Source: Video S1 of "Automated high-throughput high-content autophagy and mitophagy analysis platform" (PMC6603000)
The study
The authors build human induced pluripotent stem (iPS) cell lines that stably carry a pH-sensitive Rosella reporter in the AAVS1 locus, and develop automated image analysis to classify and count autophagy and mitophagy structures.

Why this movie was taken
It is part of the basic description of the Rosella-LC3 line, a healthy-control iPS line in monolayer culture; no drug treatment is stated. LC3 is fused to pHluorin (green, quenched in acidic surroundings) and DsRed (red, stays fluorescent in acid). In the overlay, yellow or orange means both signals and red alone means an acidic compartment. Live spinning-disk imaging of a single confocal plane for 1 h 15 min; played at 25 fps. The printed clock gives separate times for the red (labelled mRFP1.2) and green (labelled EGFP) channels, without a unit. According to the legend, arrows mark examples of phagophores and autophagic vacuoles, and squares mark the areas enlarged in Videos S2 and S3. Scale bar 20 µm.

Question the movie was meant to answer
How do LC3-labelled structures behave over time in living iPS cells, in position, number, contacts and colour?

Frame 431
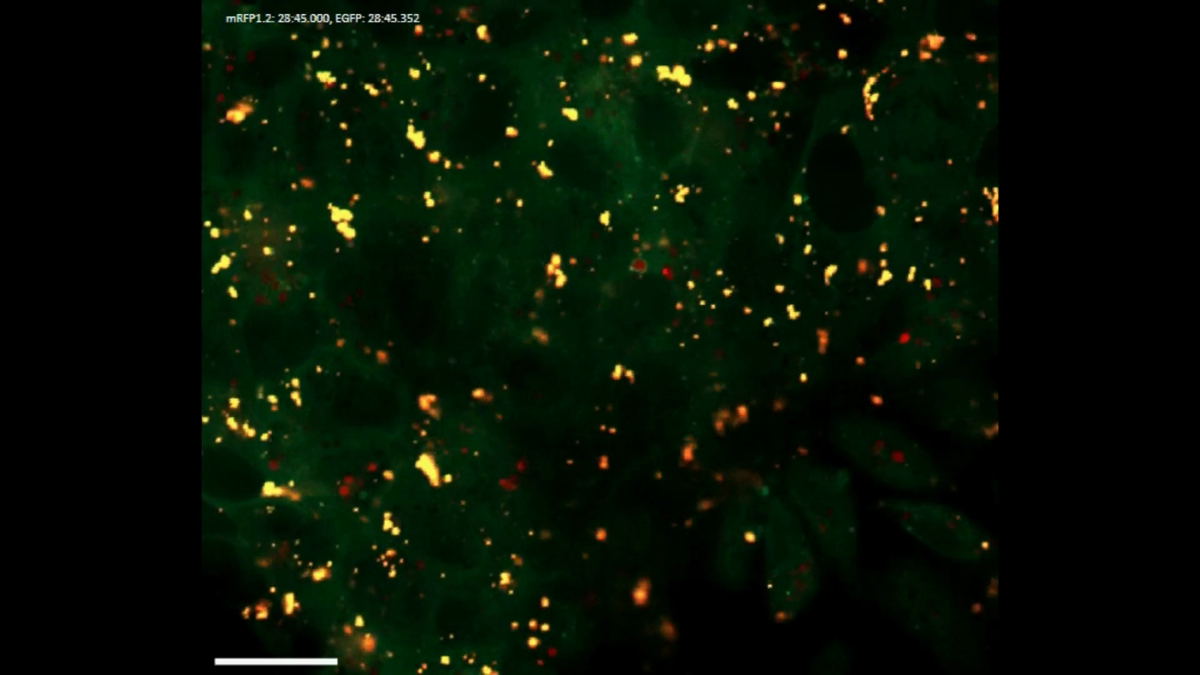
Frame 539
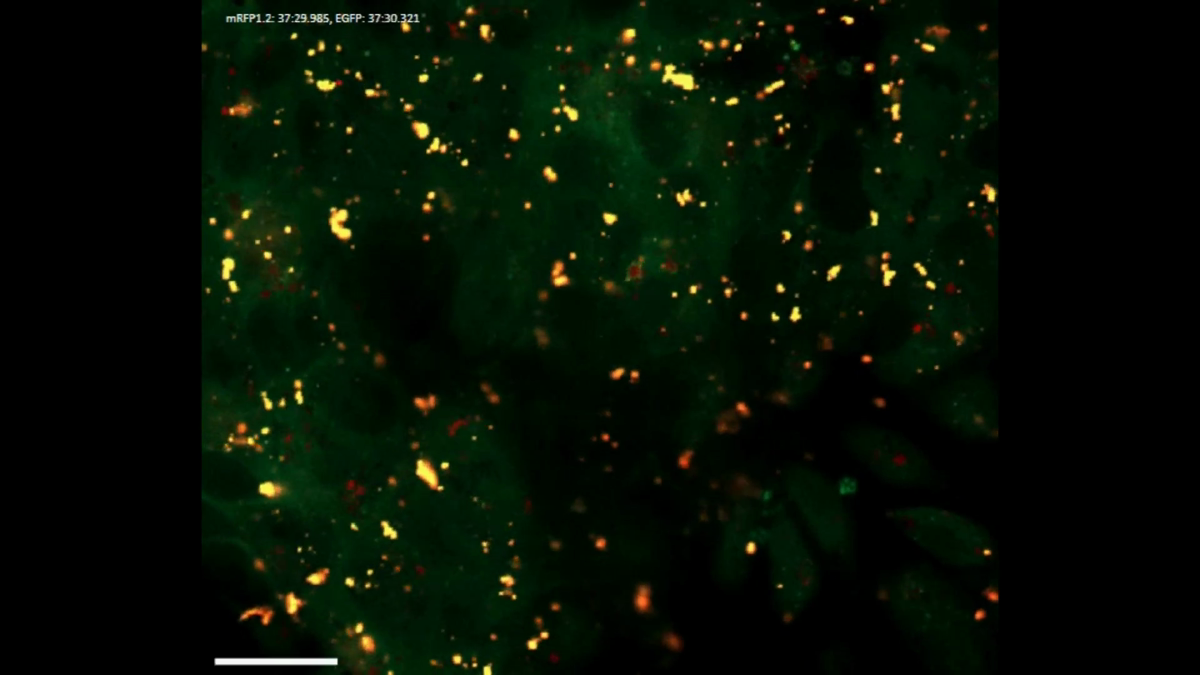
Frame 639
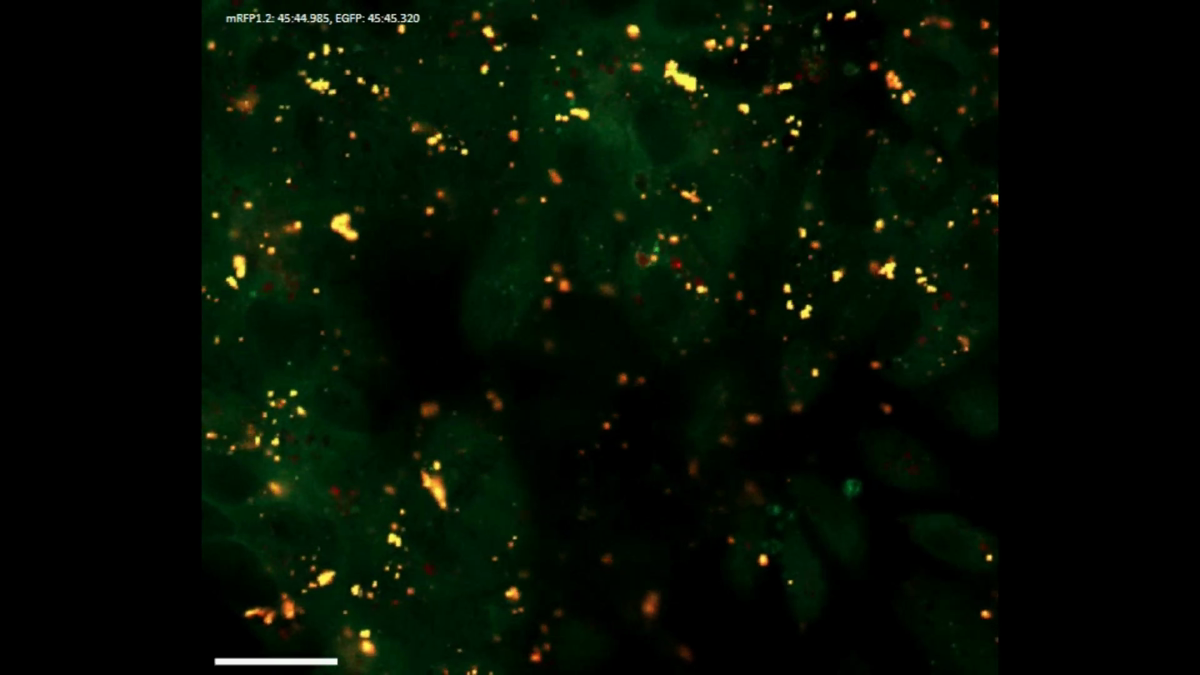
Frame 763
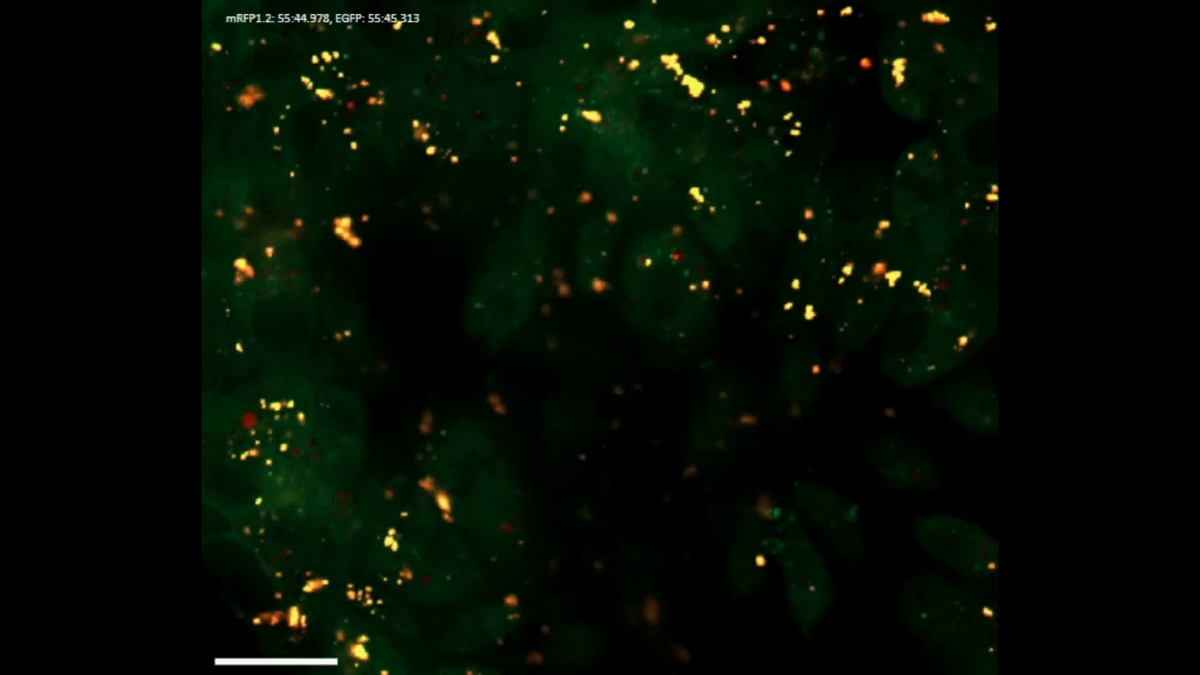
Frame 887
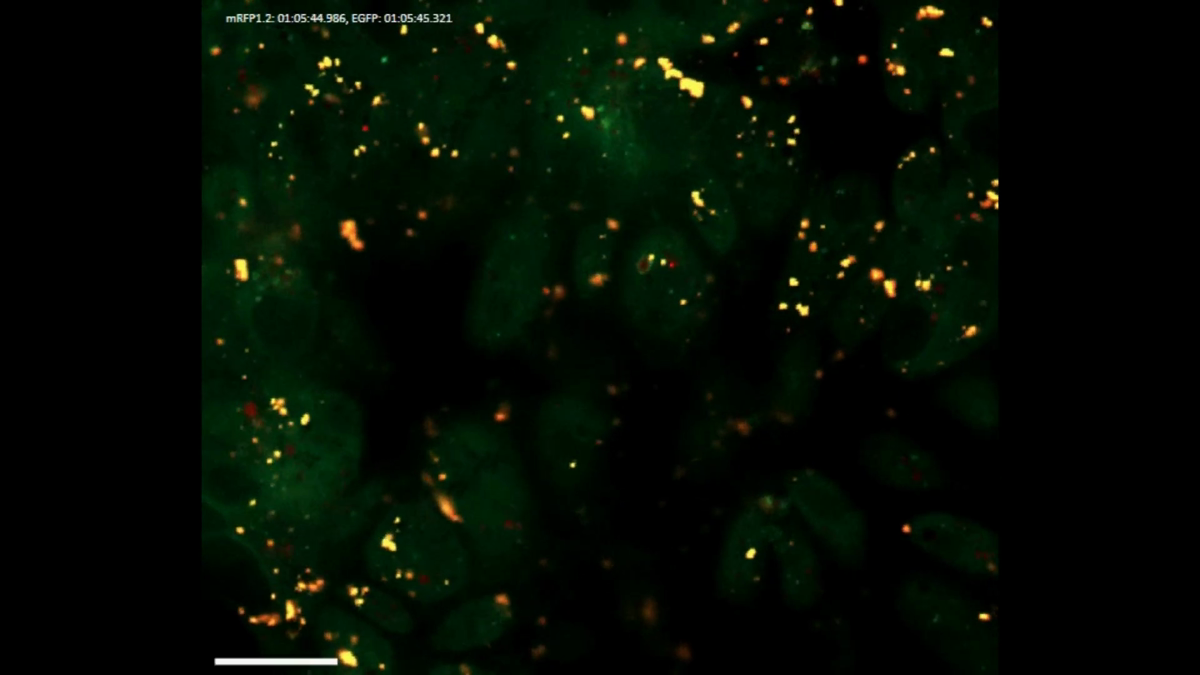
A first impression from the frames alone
A ring with pHluorin rim and DsRed-rich core persists for about 48 min. Seen: a ring of about 2 µm appears at about 26:45 and recurs at the same site to the end, with a pHluorin rim and a DsRed-rich centre, beside a DsRed-only vesicle it does not fuse with. A brief fusion intermediate would be expected to lose outer-face LC3 or become fully DsRed-only. Inference: long-lived LC3 on an acidic compartment could mean an autolysosome with stalled LC3 removal, or LC3 conjugated directly to a lysosome or endosome (single-membrane conjugation, for example after light damage). Identity across the fading near 52 min is assumed.

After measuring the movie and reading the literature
An acidic vesicle keeps its LC3 coat
In one human stem cell, one 2-micrometre, apparently acidic compartment, which the authors call an early autolysosome, keeps a rim of the autophagy protein LC3 for about 48 minutes until the film ends, although the paper describes that stage as transient.

The decisive tests of mechanism (a lysosome marker, conjugation mutants, bafilomycin, light dose, z-stacks over time) cannot be run here, and the count is one object in one cell of one recording.

Autophagosomes are thought to shed LC3 from their outer face around fusion with lysosomes, while LC3 trapped inside is digested. With this reporter, a red lumen inside a green rim should be a vesicle that has turned acidic but still carries LC3 facing the cytosol. The first reader noticed one that lasted.

It is real. It is discernible from about S1 frame 407 and remains to the end; close-up Video S2 dates it from 26:45 to about 01:14:30. It is about 2.2 µm wide, with a rim about 1.8 times cytosol both early and late. From about 29 min on, the red disc is present in 261/261 frames and the rim in 239/261. The exceptions cluster: at 51.5-54 min only 4/18 frames have a rim, while lumen and red signal also lose contrast, as a focus change would do. The red disc stays beside the same yellow punctum, so it is very likely one object, but an unbroken rim is not shown. Core red halves, as does red in the field, so no digestion can be read from it.

The vesicle beside it has no rim. Of 625 other red-blob observations in S2 and S3, 1 passed a rim test, at an image edge; that test caught the known ring in 8/12 frames. A field-wide search found no second lasting ring.

The authors arrow this exact object as "Early Autolysosome" and its neighbour as "Late Autolysosome", and Fig 1A shows the same morphology. They call the stage transient and plot counts, but I found no lifetime in the text, Figs 1-4, the supplement or Videos S1-S4. What is left as new is a minimum duration for one vesicle.

The likeliest reading is an early autolysosome that keeps or renews its LC3 coat. Outer LC3 is described as removed during fusion, which makes this one long; a published loss of about 7 min concerns luminal signal. Direct LC3 conjugation to a lysosome or endosome, known after lysosome damage, remains open. Field-wide light damage is weakened, not excluded. Acidity itself is inferred from the reporter.

Neither birth nor end is recorded, so "stalled" has no support, and one vesicle does not contradict "transient" as a population statement. Measuring a lifetime distribution with LAMP1 and z-stacks is the useful next step.

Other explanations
1. Direct LC3 conjugation to a single-membrane lysosome, endosome or macropinosome (about 22%). For: lasting rim on a large round body; LC3 reaches LAMP1-positive lysosomes within 12 min of chemical damage. Against: a DsRed-filled lumen implies much reporter already inside, more natural for autophagy (inference). Not excluded. Field-wide light damage specifically is weakened, not excluded: the neighbour is unrimmed and 1/625 other red-blob observations passed the rim test, but that test misses about a third of true cases and the other vesicles are mostly smaller.
2. Acidic vesicle overlapping a separate neutral ring (about 4%). Against: concentric while moving and deforming. Single plane, so not excluded.
3. Two successive objects across the dim interval (about 2%). Against: red disc in 38/38 frames of 402-439 beside the same punctum.
4. Mere exclusion of cytosolic reporter (about 2%). Against: rim exceeds cytosol; the excluded neighbour has none.
Late appearance is more likely entry into focus than formation: a red smear precedes a near full-size ring by about 1 min.

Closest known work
Nearest, opened: PMC6603000 (source): same object, labelled early autolysosome. New here is only its measured minimum duration (n = 1).
PMC4207750 (passages opened): pHluorin-mKate2-LC3; says cytosolic-face LC3-II is delipidated by Atg4B during fusion. Same sensor logic; no long-lived ring in the passages read.
PMC9794774 (passages opened): EGFP is lost from a canonical autolysosome in about 420 s. That is luminal loss, not an outer coat, so a loose comparison.
PMC10561555 (passages opened): GFP-LC3A moves in under 12 min to lysosomes damaged by LLOMe or GPN; also expects LC3 on LAMP1-positive autolysosomes. Here no damage agent and no marker.
PMC8732932 (passages opened): acidic and neutral LC3 vesicles with LAMP1, 2.5 min movies; too short for this duration.
PMC13199463 (passages opened): LC3-Rosella neurons and organoids; autolysosome area and density, no single-ring lifetime in the passages read.
PMC11152571 (passages opened): LC3B rings on maturing autophagosomes; no matching lifetime found.
Search results only, not opened: PMC8408152, PMC9082624, PMC11361636.

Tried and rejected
First whole-field detector too permissive (9,278 hits, mostly captions). A per-pixel version gave no output. The vectorised version worked but many of its 80 tracks are false clumps and 57 single hits, so it is no census of brief rings. First S2 tracker lost the ring at about 365-378 and in the dim interval, passing 198/283 frames; its 66/66 figure was on preselected frames and is replaced by 239/261. First control rim test found only 3/21 of the target's own observations, so its 0/375 and 1/484 negatives do not count; the revised test finds 8/12. DsRed decay against the neighbour was dropped because the neighbour is near clipping. Frozen, repeated and looped frames were checked; persistence is timed from the printed clock. Ten searches of open papers found no lifetime for LC3 rings on acid vesicles; that is a limited search.

